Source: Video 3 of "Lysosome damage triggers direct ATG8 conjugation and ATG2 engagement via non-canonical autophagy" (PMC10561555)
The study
The authors damage lysosomes in cultured human cells with chemicals and ask how ATG8 proteins, the ubiquitin-like family that includes LC3 and can be attached to membrane lipids, behave soon afterwards, and which autophagy-related pathway is responsible.

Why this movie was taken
It follows LC3A in living cells shortly after lysosome damage. MCF10A cells (human breast epithelial line) express GFP-LC3A and are treated with LLOMe (250 μM), a lysosome-damaging agent. GFP-LC3A is the only marker described; there is no separate lysosome marker. Single panel, shown in inverted grey, so darker means more GFP-LC3A. Spinning-disc confocal image stacks were taken every 30 s; the red clock (min:s) runs from 00:00 to 23:00. Playback is 4 frames/s. The exact moment of LLOMe addition relative to 00:00 is not stated. No scale bar is visible in the frames.

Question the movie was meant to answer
Does the distribution of GFP-LC3A in the cells change during LLOMe treatment, and if so, when, where and in what form?

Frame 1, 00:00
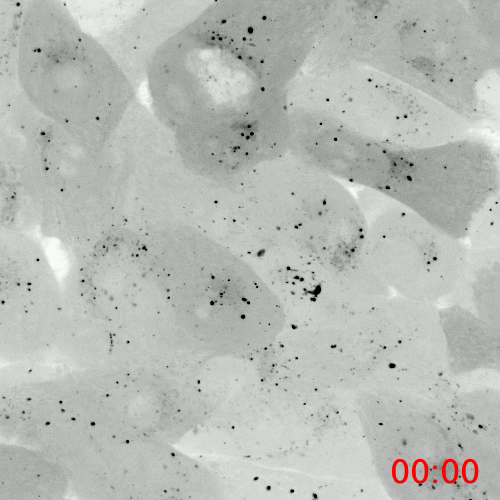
These MCF10A breast epithelial cells form a nearly confluent sheet, and each holds a large pool of soluble LC3A that can be moved onto membranes. Normally, ATG7, ATG3 and the ATG12–ATG5–ATG16L1 complex join LC3 to membrane lipid, mainly phosphatidylethanolamine on forming autophagosomes, which later fuse with lysosomes. LLOMe enters lysosomes, where cathepsin C polymerises it into membrane-damaging chains. In other work, injured lysosomes acquire ATG8s in two ways: directly on their own single membrane, through V-ATPase recruiting ATG16L1, or later as autophagosomes enclose them for lysophagy. The movie asks whether, when and where LC3A leaves the cytosol.

At the start, most LC3A is still diffuse, filling cytoplasm at levels that differ between neighbours, as expected from uneven transgene expression. Most cells also carry discrete puncta, some scattered and many gathered beside the nucleus, where lysosomes and autophagosomes commonly collect; one central cell has unusually large clumps. Because acid quenches GFP, the strong spots are probably autophagosomes or other LC3A on cytosol-facing membranes, though aggregates are possible. The fainter perinuclear haze may be small vesicles. With no lysosome marker and the LLOMe addition time unstated, these puncta could reflect basal autophagy or already include an early response.

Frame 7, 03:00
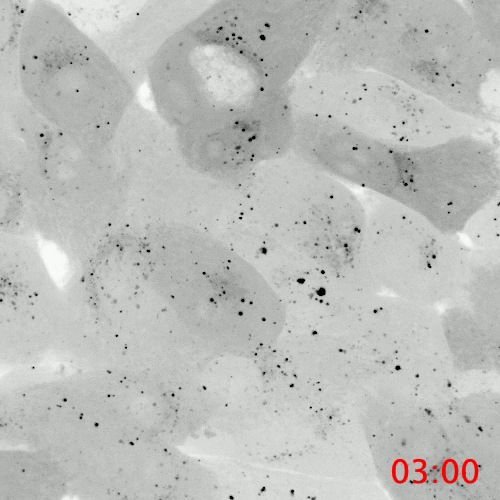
Most cells still keep their LC3A soluble at 03:00, but the left-edge cell has begun to move it onto membranes. Faint, fine vesicles appear there from about 02:30 and multiply by 03:00, when its punctate LC3A signal is between one and a half and two times its starting level. The other cells stay close to theirs. Several vesicles gaining LC3A together suggest an early damage response, although vesicles moving into view could contribute. Elsewhere the cytoplasmic pool stays about as strong, so no large transfer onto membranes has happened. Existing LC3A puncta keep shifting between frames, consistent with autophagosomes carried along microtubules, and the perinuclear clusters persist.

The clearest remodelling is in the central cell with large clumps. Its irregular group of LC3A structures consolidates into fewer, rounder bodies, probably by clustering or fusion. Beside them, a thin LC3A-positive thread bends, lengthens by about 02:00 and is gone by 02:30. It could be a membrane tubule drawn out by a motor, or a stretched autophagic membrane. One cell cannot tell us whether LLOMe caused this.

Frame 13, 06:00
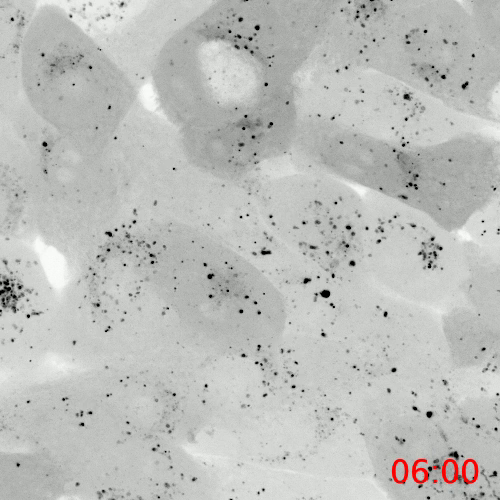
The cells are now moving LC3A onto membranes, one cell after another. In the left-edge cell, which started first, the perinuclear group of faint puncta darkens and fills in step by step, becoming a dense cluster by 06:00. The pale top-left cell follows from about 03:00–03:30 and the right-hand of the central-right cells from about 04:00. Clusters in the upper-right cells, the lower-right corner and the arc around the neighbour's nucleus strengthen from about 04:30–05:30. Some LC3A structures in the lower-right corner look elongated.

Many vesicles in one cell gain LC3A together within a few minutes, where faint ones already sat. That fits direct lipidation onto existing membranes, probably damaged lysosomes whose V-ATPase recruits ATG16L1, better than building autophagosomes one by one, which typically takes several minutes each. Without a lysosome marker, this remains inference, and clustering may contribute.

The response is uneven: several strongly expressing cells change little, perhaps because damage timing differs or their cytosolic signal hides weak puncta. Soluble LC3A remains abundant.

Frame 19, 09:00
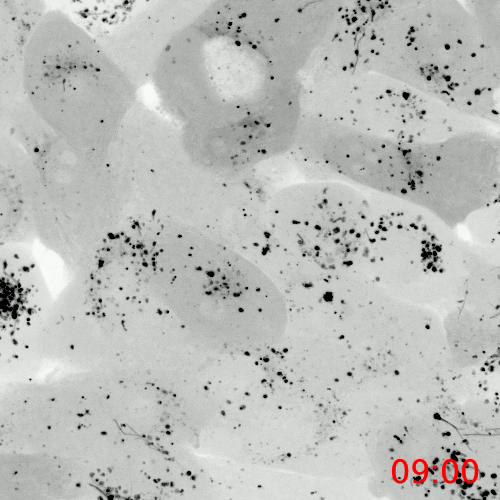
The cells are now loading LC3A onto many vesicles at once, and some of those membranes are being drawn into tubules. In the left-edge cell, its arc-bearing neighbour and the central-right and upper-right cells, existing faint puncta grow stronger and look larger up to 09:00; across the sheet, punctate LC3A nearly doubles in these three minutes. Gain on vesicles already there still favours direct lipidation of damaged lysosomes, though swelling, clustering or fusion could add to apparent size.

Short tails appear on puncta by about 07:00, when the lower-left cell already has a faint thread, and longer threads follow at 08:00–09:00 in several cells, most clearly from a large LC3A-positive body in the lower-right cell. The threads change between frames, so they are probably tubules pulled along microtubules by motors. Other studies describe such tubules on LLOMe-damaged lysosomes, where they may sort or recover membrane. Their spread makes the earlier lone thread look less like an oddity.

Some strongly expressing cells now show more perinuclear puncta, so part of the unevenness was delay. The top-left cell still has modest vesicle loading, yet it extends a thin tubule by 08:00–08:30, so tubulation does not wait for heavy LC3A loading. Cytosolic LC3A persists.

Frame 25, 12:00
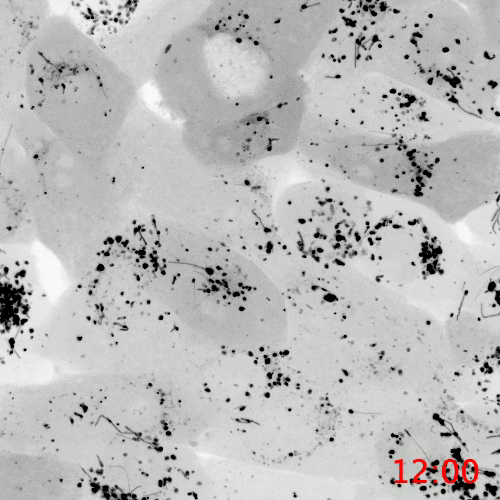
Tubulation is now widespread, and the cells are still adding LC3A to vesicle membranes. Strongly expressing cells join in: the elongated right-hand cell builds a dense perinuclear file of puncta with a short rod at about 10:00 and thin threads from about 10:30, the central one holds a long thread from its cluster from about 10:30, and the top-left one, earlier limited to a single thin tubule, shows several by 12:00. High cytosolic LC3A therefore did not prevent the response; onset simply differs between cells.

Some tubules last: the lower-left cell's thread remains and strengthens through 12:00, so LC3A probably stays on the tubule membrane or keeps being added. In other work, ATG8s on LLOMe-damaged lysosomes recruit TBC1D15, which assembles tubulation machinery including kinesin-5B, but that recruitment does not need V-ATPase–ATG16L1 lipidation, whereas a separate LRRK2-driven tubulation does need direct single-membrane lipidation (PMC11983544). Either could apply here. I see no clear severing.

Central-right vesicles become darker, more elongated and more crowded, suggesting clustering or fusion alongside lipidation. Their cytosol looks slightly paler, perhaps from LC3A transfer or bleaching, yet much LC3A remains soluble.

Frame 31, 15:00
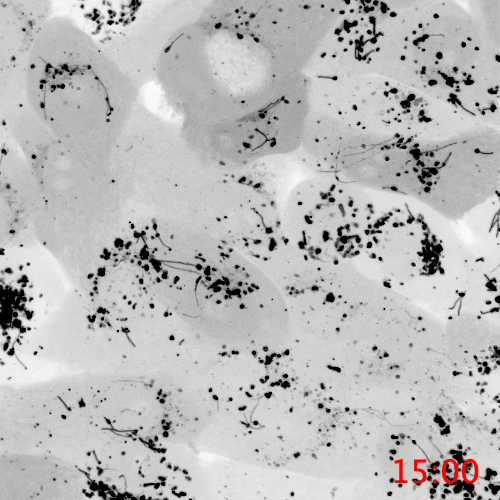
The cells are now drawing more of their loaded membranes into tubules while still adding LC3A, more slowly than before. The elongated right-hand cell shows this best: fine LC3A-positive threads leave its perinuclear cluster, reach past the nucleus to the cell margin by about 13:30–14:00, and form a branching array by 15:00. Such long, directed growth fits motors pulling membrane along microtubules. On the opposite side, a vesicle already lying at the cluster's edge at 12:30 sprouts a tail by 13:00–13:30, and by 14:00 stands clear of the cluster with the tail leading. It keeps moving outward, nearing the margin by 15:00, so motors probably haul the whole vesicle as well as the tubule. Thicker tails also project from the cluster itself from about 14:00.

The top-left cell gains perinuclear LC3A. Its curved thread lengthens to 14:30, then is shorter at 15:00 with puncta beyond its tip, possibly fission or vesicles carried along it. The central-right cell's vesicle clusters change less, and its one long thread, over the nucleus at 13:00, is gone 30 s later.

Vesicles in the pale upper-right cell look hollow, placing LC3A on their outer membrane. This fits lipidation of swollen lysosomes, although autophagosomes can also appear as rings. Soluble LC3A remains plentiful.

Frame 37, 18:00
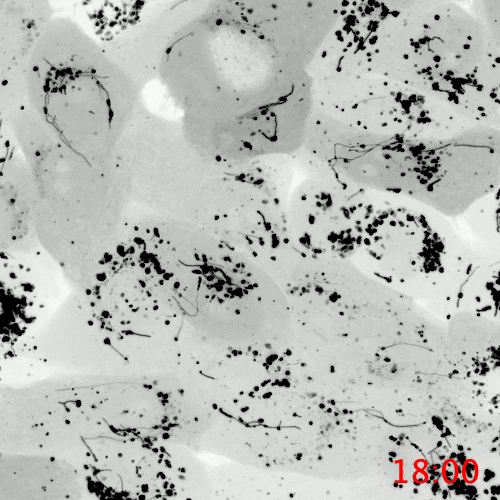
The cells are now extending and remodelling tubules more than they are recruiting new vesicles, although late responders keep adding LC3A to membranes already marked. In the top-left cell, an LC3A-positive tubule grows from the perinuclear cluster well beyond the nucleus by 17:00–18:00, while its partner on the other side thickens. Tubules also lengthen and strengthen in the lower cells. Thickening suggests continued LC3A lipidation on tubule membranes, although bundling or fusion could contribute. The left-edge cell has by contrast reached a plateau, suggesting that its damaged membranes are largely loaded or its soluble pool is running low.

The network is dynamic. The threads bridging the central perinuclear clusters persist to 16:00 but are lost by 16:30, as stout tubules gather in one cluster; retraction, severing or movement out of the imaged depth could explain this. The elongated right-hand cell's branches become fewer and thicker, and one forms a sharp bend, perhaps following crossing microtubules. The body carried to its margin rounds up by 17:00, then extends a new tail back toward the cluster by 17:30–18:00, so a separated vesicle can tubulate again.

Vesicles in the central-right cell pack more tightly; a vesicle near its margin grows a stout tail, but extensive tubulation is absent. Ample soluble LC3A remains in many cells.

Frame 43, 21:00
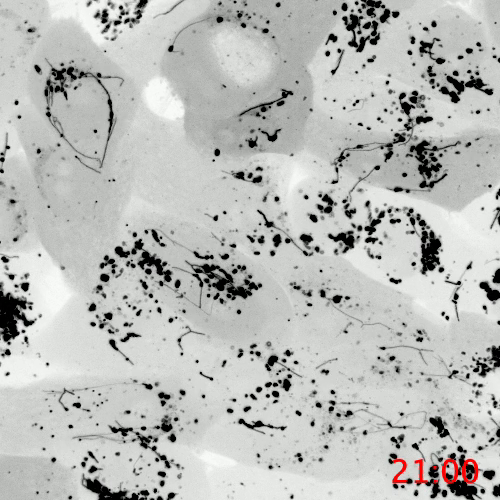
The cells are still building tubules, with little sign of broad new vesicle recruitment. In the top-left cell, LC3A-positive tubules on opposite sides of the nucleus keep lengthening; the second advances quickly after 20:00, and by 21:00 their ends meet or cross, almost encircling the nucleus. Microtubules curving around the nucleus would provide such tracks, but whether the membranes fuse is unclear. A separate-looking thread has also appeared just beyond the meeting point at 21:00.

Separation accompanies growth. In the elongated right-hand cell, a body pulls away from the perinuclear cluster with a tubule leading from about 19:00. A thin bridge joins body and cluster at 19:30–20:00; by 20:30 a gap has opened, with a stub left on the cluster, and by 21:00 the body stands alone with its tubule at the cell margin. Fission of the bridge is the simplest reading. On the opposite side, the long thread gives way to short pieces and puncta by about 20:30. The older branches become thicker and beaded, perhaps through bundling or vesicles travelling along them.

The central cell with large clumps sends out a tubule at about 19:00 that is long by 19:30–20:00 and kinked by 20:30–21:00, though its vesicles stay sparse. The central-right cell's packed vesicles change little and its few tubules are brief, suggesting that strong LC3A recruitment does not by itself ensure extensive tubulation.

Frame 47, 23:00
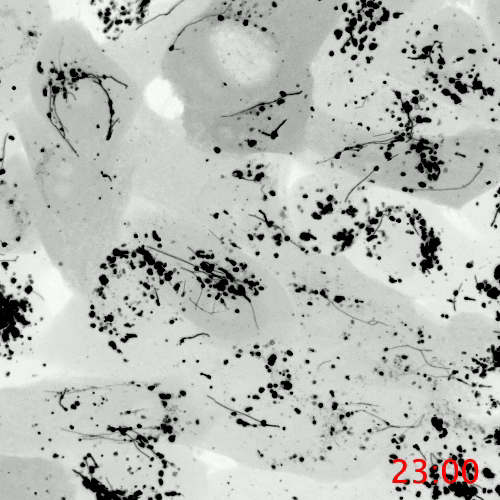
The cells are now growing, withdrawing and probably cutting tubules at the same time. In the top-left cell, the two LC3A-positive tubules that met beyond the nucleus separate by 21:30, so any fusion did not last. One withdraws at once and its end thickens; the other stays extended to 22:00 and is shorter by 22:30. The separate thread near their meeting point shortens into a beaded piece that persists and drifts away through 23:00. Its persistence argues against a vesicle passing by and makes severing likely, although its parent tubule is uncertain.

In the elongated right-hand cell, a tubule from a body near the margin grows quickly after 21:30 and curves along the cell edge, as if following a microtubule. The tubule on the body that left the cluster shortens by 21:30, then lengthens again by 22:00, so a separated membrane still tubulates. Another leaving the cluster gives way to scattered puncta at 22:00, perhaps by fission or retraction.

Long threads again bridge the central clusters. The packed central-right cell shows only fine threads.

Overall, LC3A moved onto vesicles from about 02:30 in the earliest cell and by about 06:00 in most responders, then marked tubules, while much stayed soluble in many cells. Total loading was slowing but had not stopped by 23:00. This movie alone cannot identify the lipidation pathway.

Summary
MCF10A cells hold LC3A mainly as a soluble cytosolic pool that can be lipidated onto membranes. At 00:00 they show diffuse LC3A and scattered puncta, probably basal autophagosomes or an early response. Vesicles gain LC3A together from about 02:30 in the left-edge cell, which has a dense cluster by 06:00, and from about 03:00–06:00 in most other responders. Such parallel gain on existing puncta fits direct lipidation of LLOMe-damaged lysosomes better than sequential autophagosome assembly, but the vesicles are unidentified. Tails and faint threads appear by about 07:00 and clear tubules by 08:00–09:00, even in a cell with little vesicle loading. By 18:00 tubules span much of some cells, probably drawn by motors along microtubules. Through 23:00 they grow, shorten and rearrange, and a few pieces separate, most clearly a tubule-bearing body at 20:30. Punctate LC3A rises about eight- to ninefold over the movie, slowing late. In other work, LC3-family proteins on damaged lysosomes recruit tubulation machinery, including TBC1D15 or LRRK2 (PMC11983544). Many cells keep abundant soluble LC3A, but the strongest responders become distinctly pale.

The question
Yes, GFP-LC3A redistributes during LLOMe treatment, and the movie answers when, where and in what form clearly at the descriptive level. LC3A is mostly diffuse at 00:00, accumulates on mainly perinuclear vesicles from about 02:30 in the first cell and by about 06:00 in most responders, then also marks tubules from about 07:00–09:00 (12:00, 18:00 and 23:00 frames). Timing varies between cells. The answer is partial on cause and identity: LLOMe addition time is unstated, no untreated control is shown, and no lysosome marker tells damaged lysosomes from autophagosomes. The movie cannot separate direct lipidation, whether through V-ATPase and ATG16L1 or through TECPR1, which LLOMe can also recruit (PMC11361636), from canonical autophagy, nor prove lipidation itself.

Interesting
1. Vesicles sprout long, dynamic LC3A-positive tubules, two of them curving around a nucleus in the top-left cell (18:00–23:00), and some membrane pieces break away. They could recover lysosomal membrane. I am confident of the tubules and fairly confident of separation, not of their origin. Test with co-imaging of LAMP1 and a second lysosomal marker, because LRRK2-driven tubules lack LAMP1 (PMC11983544), plus nocodazole, and kinesin-5B, TBC1D15 or LRRK2 depletion.

2. Neighbours respond very differently: the left-edge cell forms a dense cluster by 06:00, while the cell below the top-left one has few puncta even at 23:00. Cathepsin C activity, lysosome number or repair capacity could differ. The variation is clear, its cause is not. Test with galectin-3 and a cathepsin C activity probe in the same cells.

3. The left-edge and central-right cells lose cytosolic signal as their vesicles load, more than weakly responding neighbours do. This suggests the soluble pool is being used up and could limit recruitment; the left-edge cell's loading indeed levels off by about 15:00. I am moderately sure, since cell thinning or movement and display saturation could contribute. Test by measuring whole-cell and cytosolic GFP through full stacks, with lipidation-deficient LC3A as a control.

